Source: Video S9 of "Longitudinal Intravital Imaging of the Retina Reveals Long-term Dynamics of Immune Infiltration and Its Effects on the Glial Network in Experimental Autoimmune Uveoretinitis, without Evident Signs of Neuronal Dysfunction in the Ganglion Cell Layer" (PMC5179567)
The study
The authors built a two-photon setup for imaging the retina repeatedly through the eye of living, isoflurane-anaesthetised mice. They use it to follow immune cells, glia and neuronal calcium in experimental autoimmune uveoretinitis (EAU), induced by immunization with IRBP peptide 1–20.

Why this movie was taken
It belongs to a series filming the same CX3CR1+/- EGFP mouse at several days after immunization; this one is day 28, classed as peak disease. Green: EGFP in CX3CR1+ cells (microglia and macrophages). Red: blood vessels labelled with injected rhodamine dye. The main vessels meet at the optic nerve head. Single panel; a 1,400 × 1,400 × 300 µm volume was recorded every minute, z-step 6 µm, with printed clock from 0 to 19 min. Scale bar 300 µm. Small coloured dots and lines are drawn on the frames; the caption does not explain them, but they are probably cell tracks. The day is not printed on the frames.

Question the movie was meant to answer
What shapes do CX3CR1+ cells have, do they move relative to the vessels and optic nerve head, and how is the vessel dye distributed over time?

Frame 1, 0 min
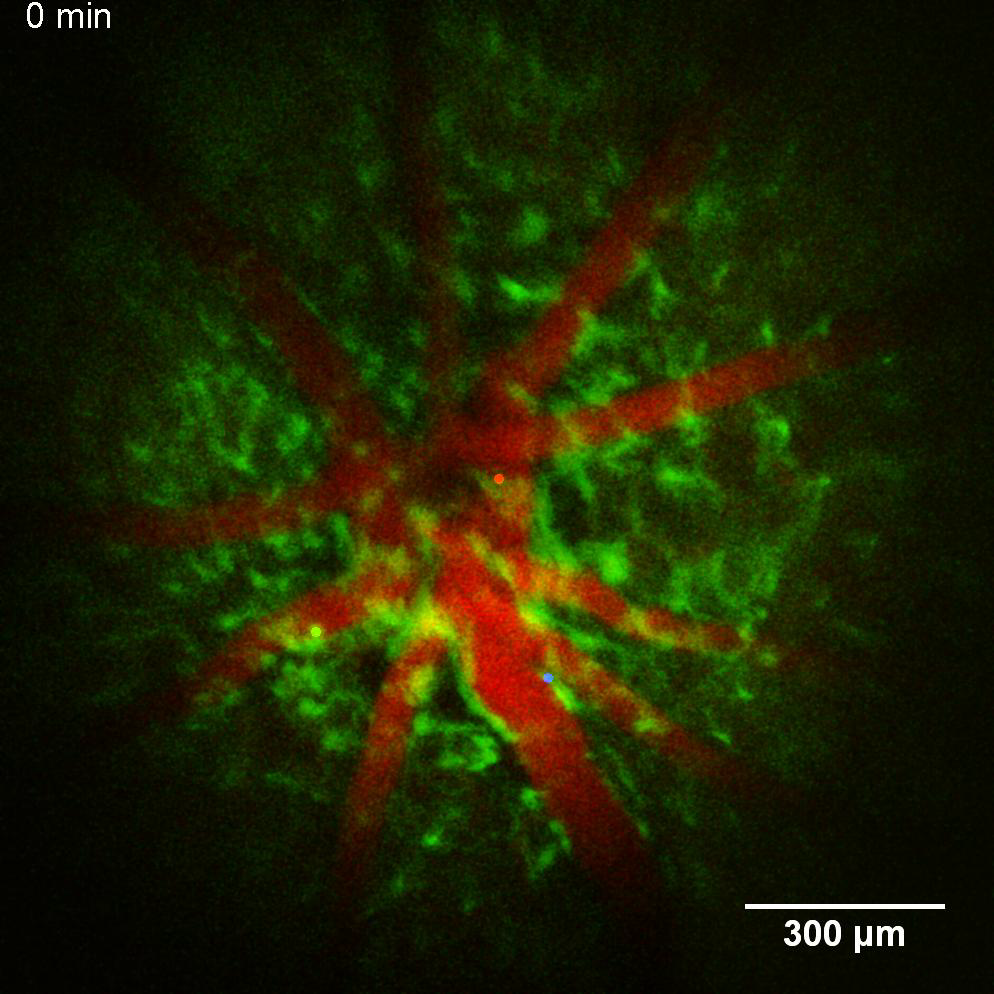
The retina is seen here through the eye of a living mouse, where the large vessels supplying and draining its inner layers converge on the optic nerve head. In a healthy retina, microglia stand evenly spaced with fine branches that sample the neural tissue, while tight endothelial junctions form a blood-retinal barrier that limits entry of plasma and leukocytes. In EAU, T cells primed against IRBP attack the photoreceptor layer, activating microglia and recruiting monocytes that become macrophages. CX3CR1-EGFP marks both resident and recruited cells, so it cannot separate them. The movie asks whether these cells travel and whether the barrier holds dye over 19 minutes.

At this peak-disease stage the CX3CR1+ cells look inflamed and reorganised: they crowd around the nerve head and line several vessels as elongated sheaths, most clearly beside the widest trunk. Between vessels, stout, compact or short-branched cells and clusters replace the regular mosaic expected in health. This probably reflects perivascular accumulation, although EGFP overlying a vessel could lie above or below it if depth is projected. Rhodamine remains mostly within the vessel outlines, with no obvious large pool outside, but one frame cannot exclude slow leakage. The marked cells, probably tracked, lie at or near vessels; their motion is still unknown.

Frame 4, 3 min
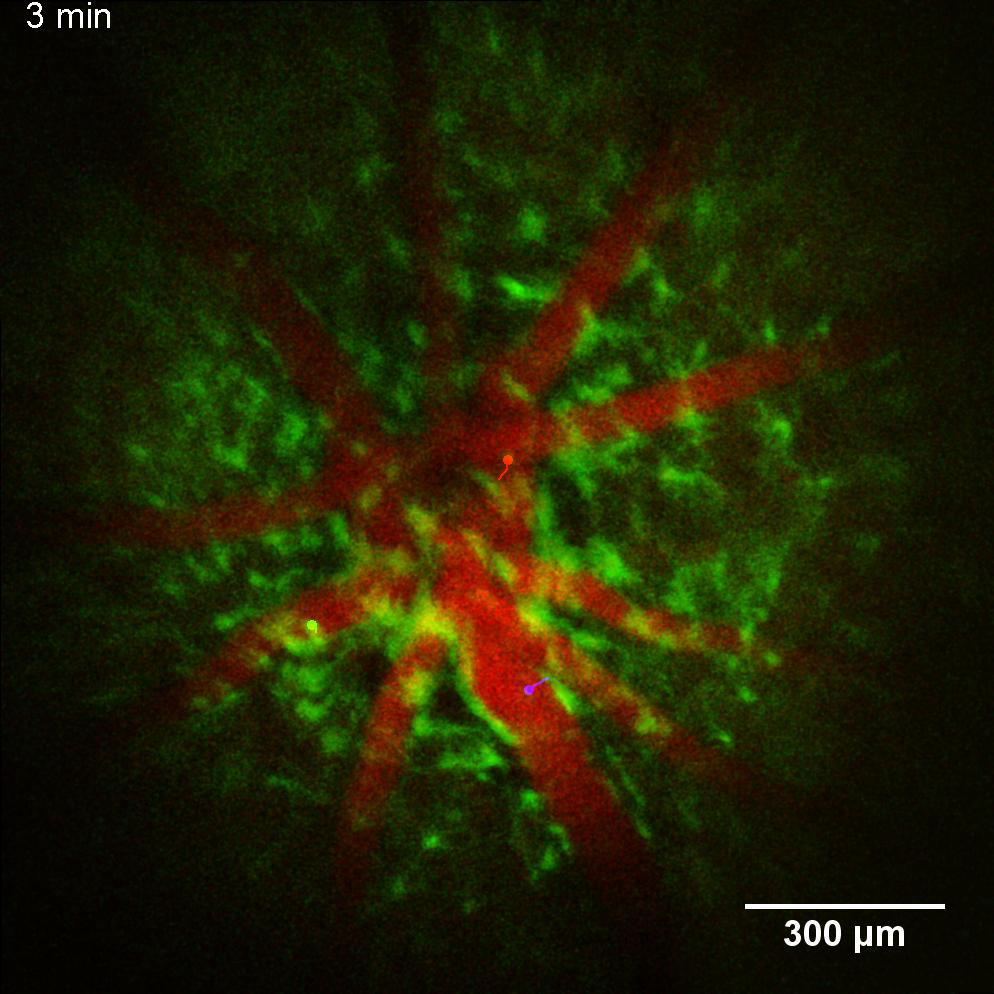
A small subset of CX3CR1+ cells may be crawling on or over vessels while most hold position. If the marks follow cells, the one at the nerve head and the one beside the widest trunk each advance about 30 µm in 3 minutes, roughly 10 µm/min, while the third moves only about 10 µm. The two faster paths point in different directions while the sheaths and vessels shift by only a few micrometres, so drift of the eye does not explain them. The cells under the marks are hard to resolve, so the tracks carry most of this evidence.

That pace is far slower than blood flow and faster than microglial bodies usually move, and it lies near the 12 µm/min reported for monocytes patrolling microvessels elsewhere (PMC5742122). The trunk track starts at an elongated cell on one wall and heads out over the lumen, across the vessel instead of along it, though the view cannot tell inside from outside. The sheath cells stay put, consistent with settled perivascular cells.

Rhodamine still outlines the vessels, but vessel signal has already slipped from about 3.9 to 3.3 times that of tissue. No local pool forms, so dye clearance is as likely as slow leakage.

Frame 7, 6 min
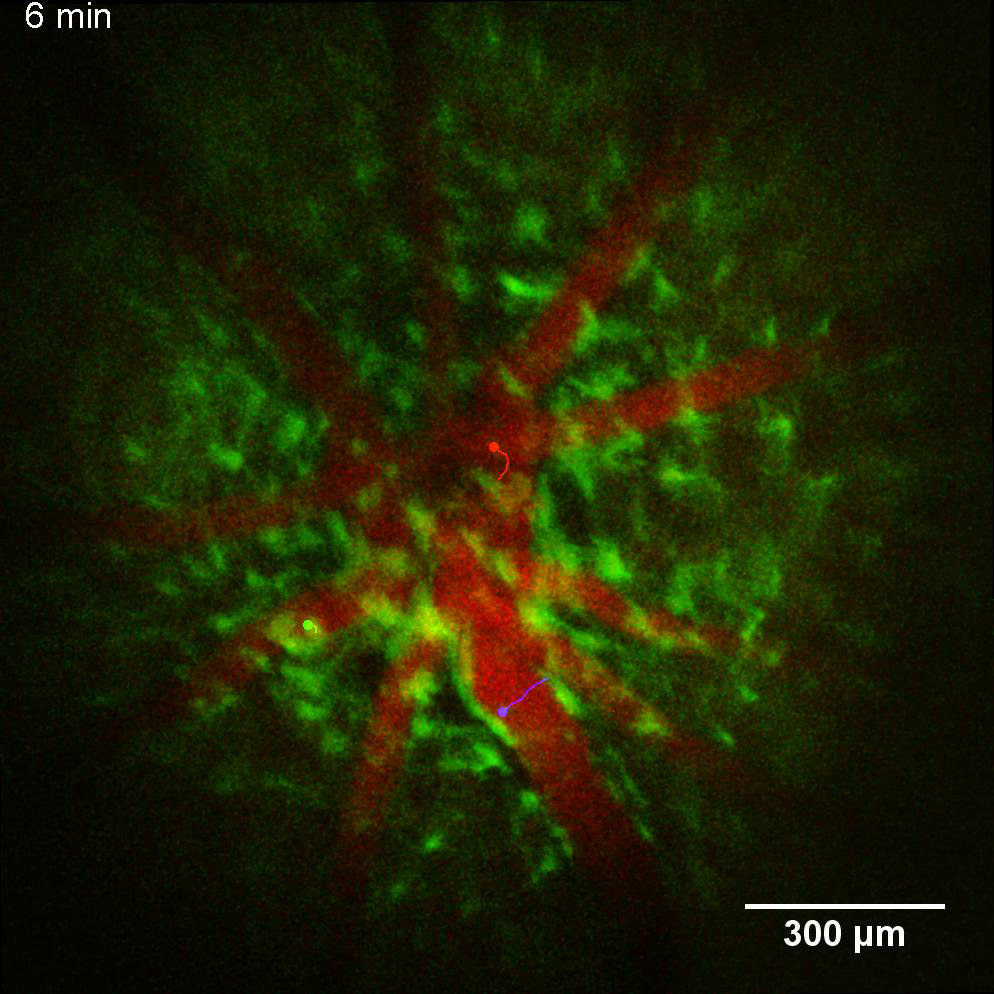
Two CX3CR1+ cells now appear to be crossing the widest trunk on diverging courses. If its mark follows a cell, the first keeps a steady oblique path of about 17 µm/min and has nearly reached the sheath-lined opposite wall. A second, unmarked EGFP spot, first faintly seen about 23 µm from it at 3 min, moves along the trunk toward the nerve head at about 18 µm/min. Their paths separate while the walls stay still, so neither eye drift nor bulk flow carries both. Patrolling monocytes elsewhere crawl at 12 µm/min in microvessels and 36 µm/min in arteries, with or against flow (PMC5742122). Cells on the outer wall or in overlying vitreous could look the same.

The cell at the nerve head stays slow for two minutes, then turns and covers about 20 of its roughly 30 µm in the last minute, a stop-and-turn pattern suggesting local searching. The third cell ends about 5 µm away, perhaps held by adhesion.

The surrounding sheaths and clusters keep their places. Rhodamine contrast between vessel and tissue falls further, to about 2.9-fold, without a pool beside any vessel.

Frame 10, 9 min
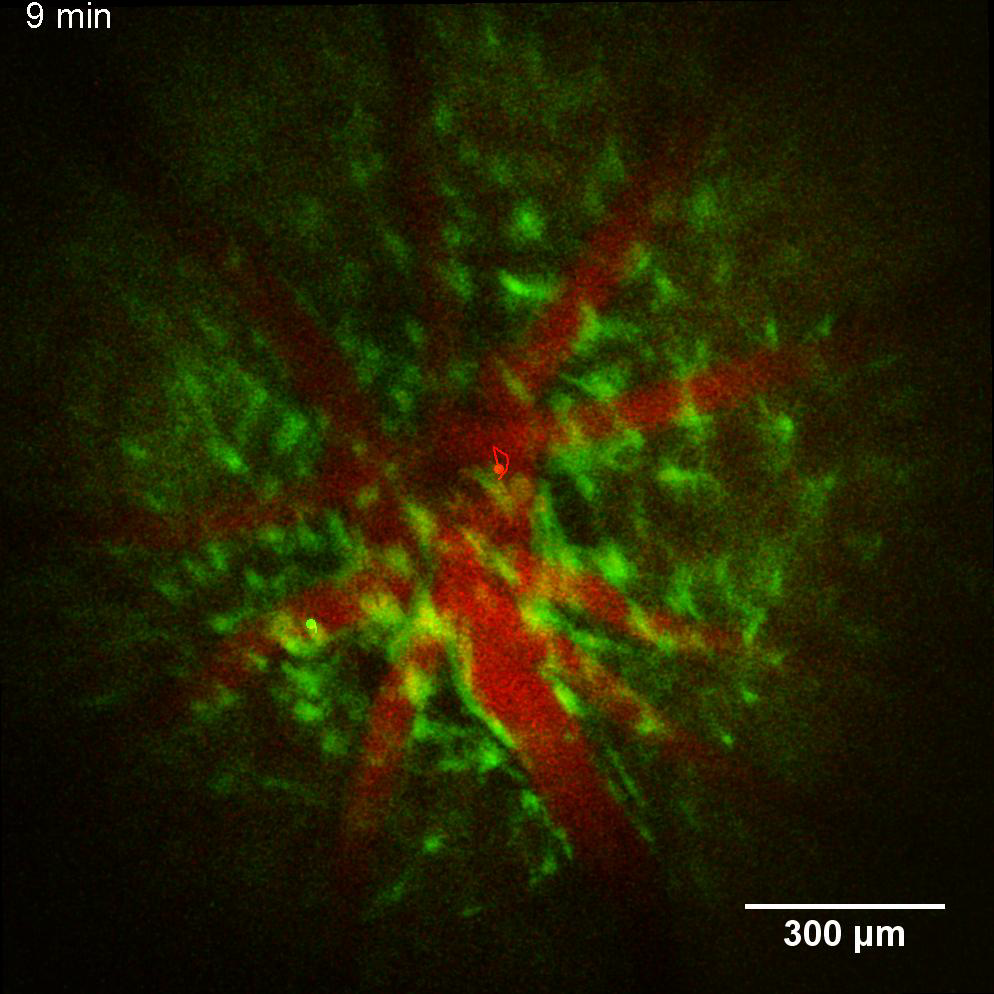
The cell that crossed the widest trunk seems to have arrived at the sheath-lined wall and stopped there. Its track ends after 6 min, but an EGFP spot appears about 15 µm farther on at 7 min. It then lies against the wall's inner edge, some 20 µm nearer the nerve head, at 8 and 9 min. Slowing and holding at the wall suggests adhesion beside the perivascular sheath, though lying against it in this view does not show extravasation. The second, unmarked cell advances toward the nerve head until 7 min and is no longer separable by 9 min, perhaps lost beneath the wall's EGFP, out of depth or into the blood.

The marked cell at the nerve head, if its track is reliable, patrols a small patch. It barely moves for a minute, runs about 25 µm back in the next, then slows, ending roughly 15 µm from its starting point after nine minutes. This pause, run and reversal strengthens the local-search reading. A monocyte or macrophage could be sampling adhesion and chemokine cues, though none is visible here.

The third cell stays within a few micrometres, consistent with firm attachment. Perivascular cells remain settled. Rhodamine keeps fading in the widest trunk, with no new pool outside.

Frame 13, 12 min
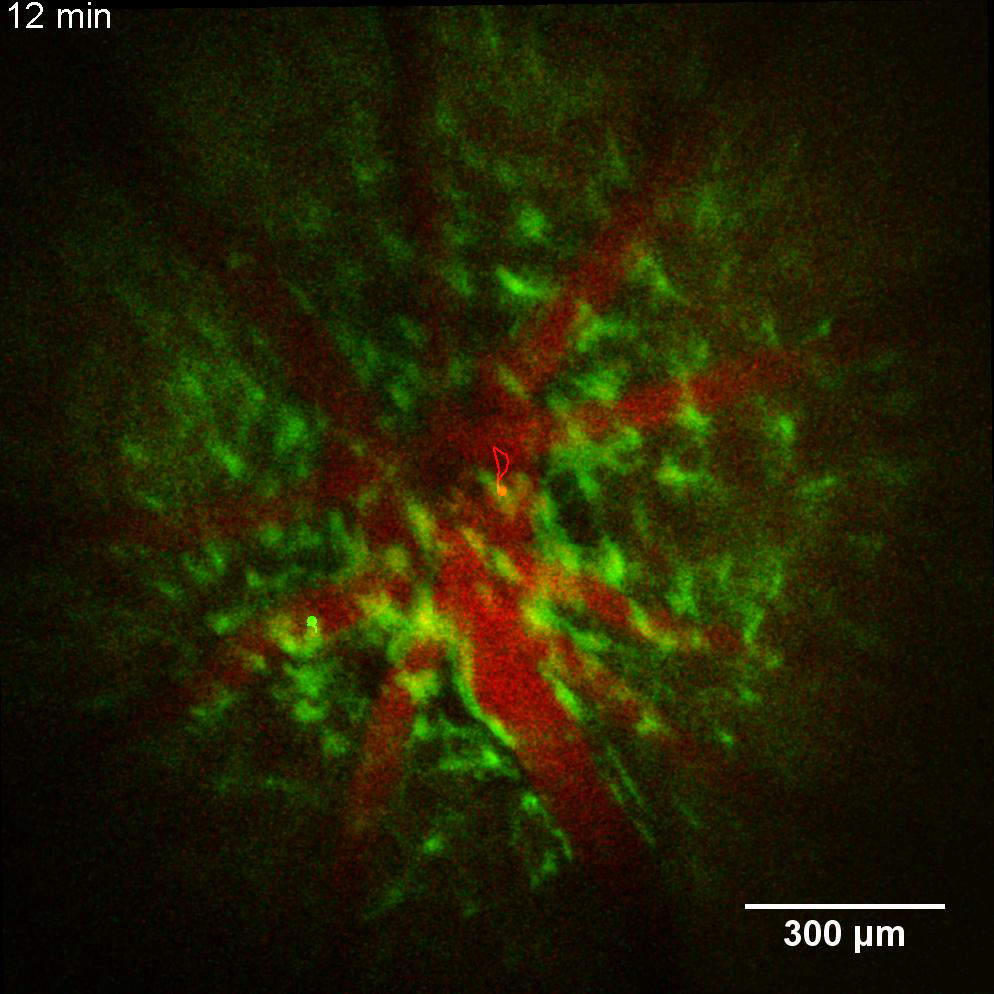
The CX3CR1+ cell resting against the widest trunk's wall becomes indistinguishable from it. Its EGFP spot holds at the inner edge through 10 min, roughly halves by 11 min and is gone by 12 min. It may have flattened into the sheath, left the imaged depth or detached into the blood; these frames do not separate those fates.

The marked cell at the nerve head resumes its run, moving toward the widest trunk at about 15, then 20 µm/min, before slowing to about 8 µm in the last minute. It passes back by its starting point and ends roughly 20 µm beyond it, so its patch now spans nearly 70 µm. Alternating runs and pauses still fit a monocyte or macrophage searching locally. The mark now lies on an elongated CX3CR1+ body that was there from the start and barely moves, so a switch of the track onto a settled neighbour is also possible.

The third cell shifts about 5 µm and then stays put. The perivascular sheaths and clusters hold their places. Rhodamine contrast between vessel and tissue is down to about 2.5-fold, with no growing pool to indicate focal leakage.

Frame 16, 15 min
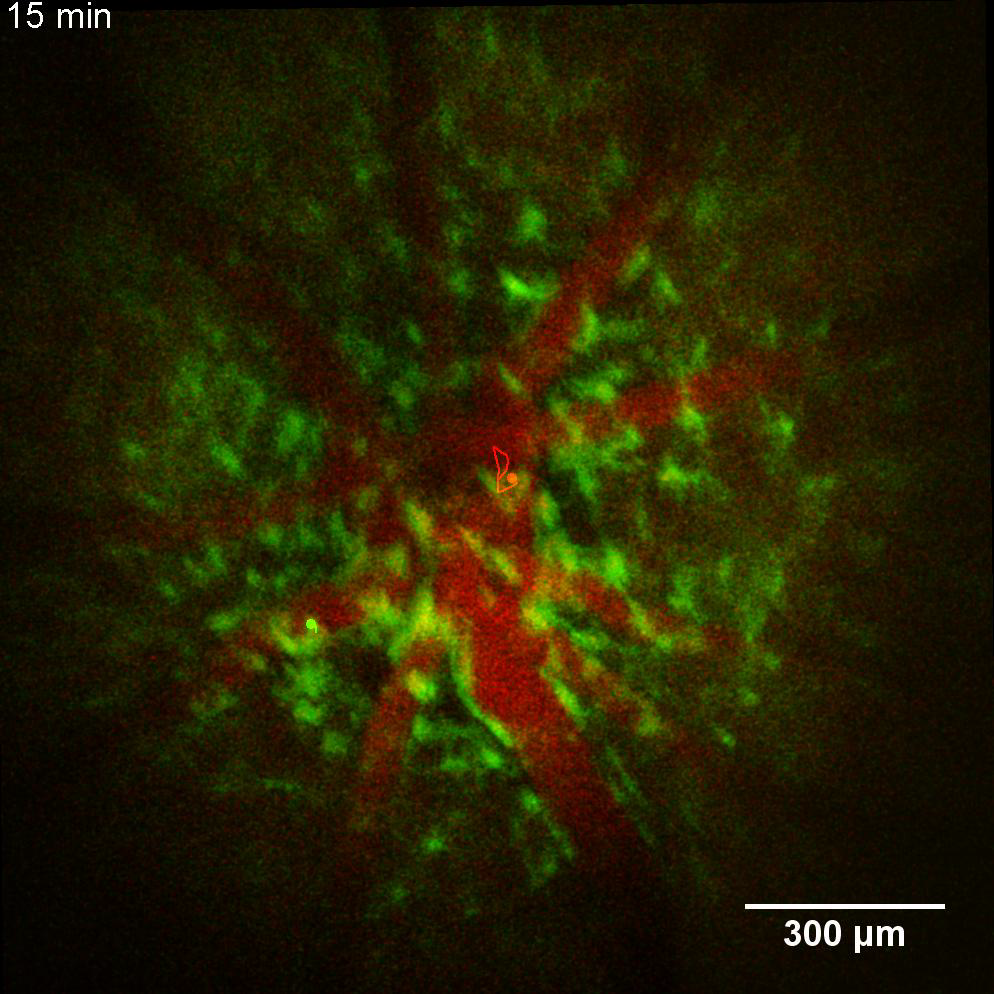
The marked cell at the nerve head has abandoned its run toward the widest trunk. It turns sharply sideways and covers about 20 µm in the first minute, nearly pauses in the second, then doubles back about 10 µm in the third. It ends some 25 µm from where it was at 12 min and widens its searched patch rather than leaving it. A second run, pause and reversal would suit confined searching by a monocyte or macrophage better than directed migration toward a distant cue.

The sideways step, however, crosses from the elongated CX3CR1+ body it reached at 12 min to a rounded one beside it, and both were already there and hardly move. The cell may be crawling among settled neighbours, perhaps held by adhesion or contact, but the mark could equally have shifted from one body to the other.

The other marked cell moves only about 5 µm, still consistent with attachment. The perivascular sheaths hold their places. Rhodamine contrast has slipped to about 2.3-fold. Tissue between vessels looks brighter in this channel, but its noise and the EGFP spilling into it have risen too, so stronger display gain explains the haze better than dye entering the retina.

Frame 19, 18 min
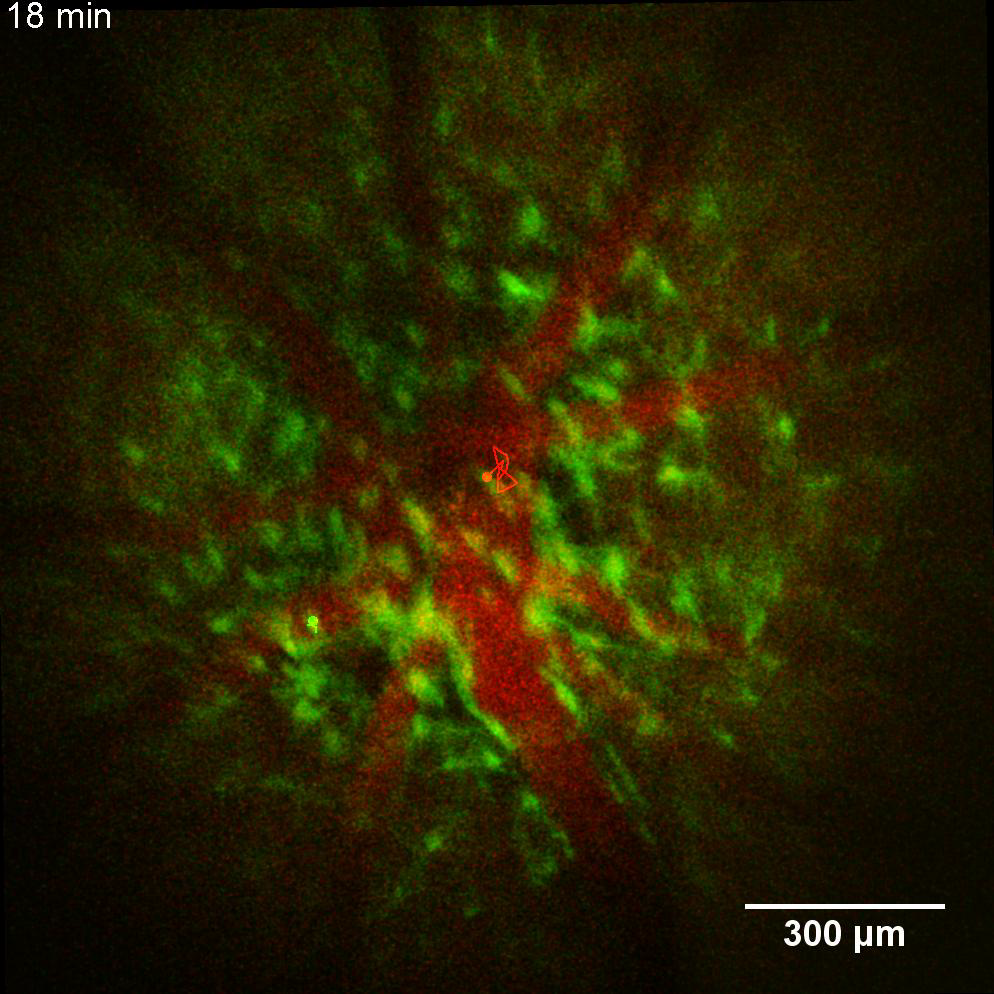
The marked cell at the nerve head, if its track follows one cell, keeps circling instead of leaving. It runs back across its earlier path for two minutes, at about 20 then 12 µm/min, heading away from the widest trunk. It then reverses obliquely by about 33 µm in the last minute, its fastest step yet, and ends on the opposite side of its patch.

That final step weakens my confidence in the searching reading. It lands on the far end of the elongated CX3CR1+ body that has been there throughout, and EGFP there is no brighter than before the mark came, so no arriving cell is evident. A jump of the track between settled cells is now the likelier explanation.

The other marked cell shifts only about 5 µm, but the CX3CR1+ arc beside it changes. Its nearer arm dims by about a fifth while its farther arm and the cell next to it stay bright. A process may be withdrawing, or moving out of focus. The sheaths keep their places, so most CX3CR1+ cells remain settled.

Rhodamine contrast is about 2.1-fold, weakest against its start in the widest trunk and the left-hand branch, with no pool beside them, so I would not read this as leakage.

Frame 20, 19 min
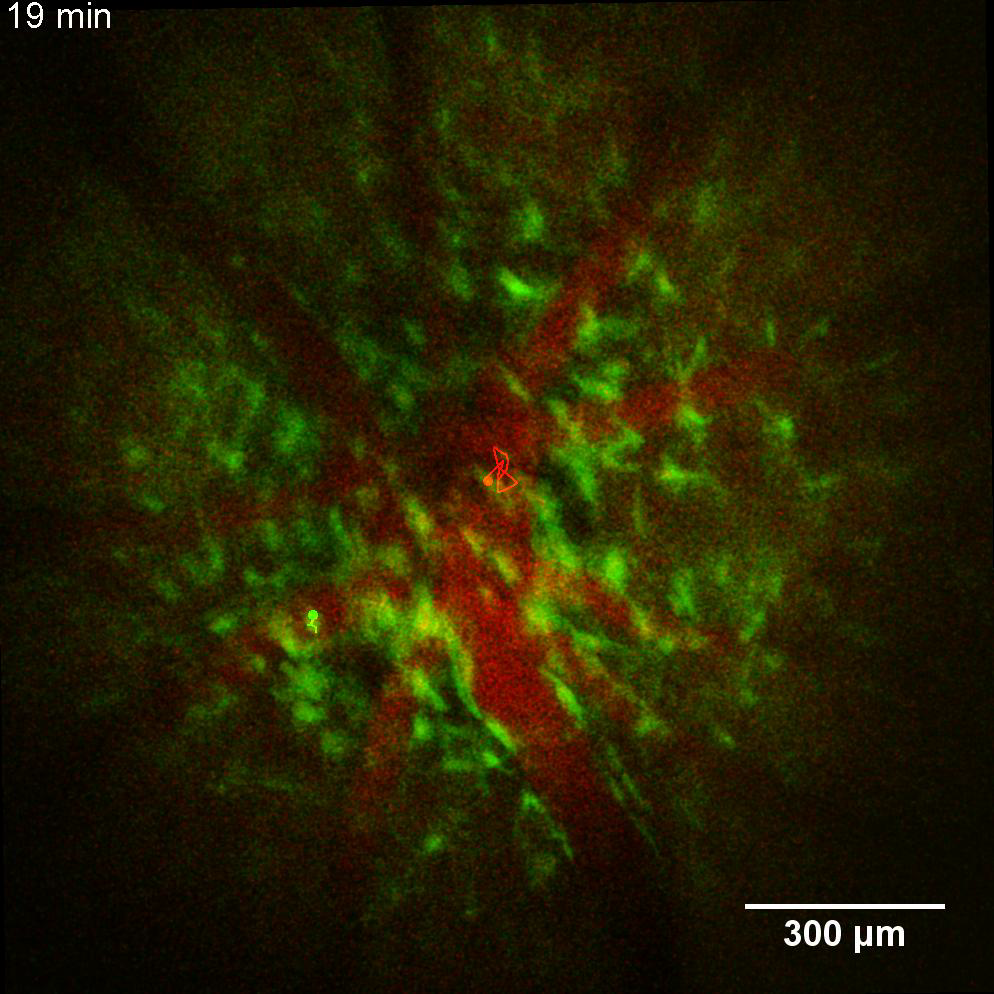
The marked cell at the nerve head pauses in this last minute, moving only about 5 µm after its 33 µm step. A monocyte or macrophage alternating runs with adhesive pauses would do this, but so would a mark that had jumped onto a settled cell, so the doubt raised at 18 min remains. The other marked cell shifts about 9 µm, a large step for it in one minute, while the nearer arm of the CX3CR1+ arc beside it dims a little more. Its attachment may therefore allow slow local shuffling, although the step is close to what tracking error could produce.

The perivascular sheaths and clusters keep their places; slightly crisper processes beside the widest trunk probably reflect focus rather than remodelling. Across 19 minutes, most CX3CR1+ cells stay settled around inflamed vessels, and no cell is seen passing through a wall.

Vessel rhodamine ends at about 2.1 times tissue, down from 3.9, and no local pool has formed. The channel has also been brightened progressively, judging by its rising noise and EGFP spill, so the true loss from vessels is probably larger than it looks. That fits dye clearing from the blood and argues against rapid focal leakage, but not against slow or earlier barrier damage.

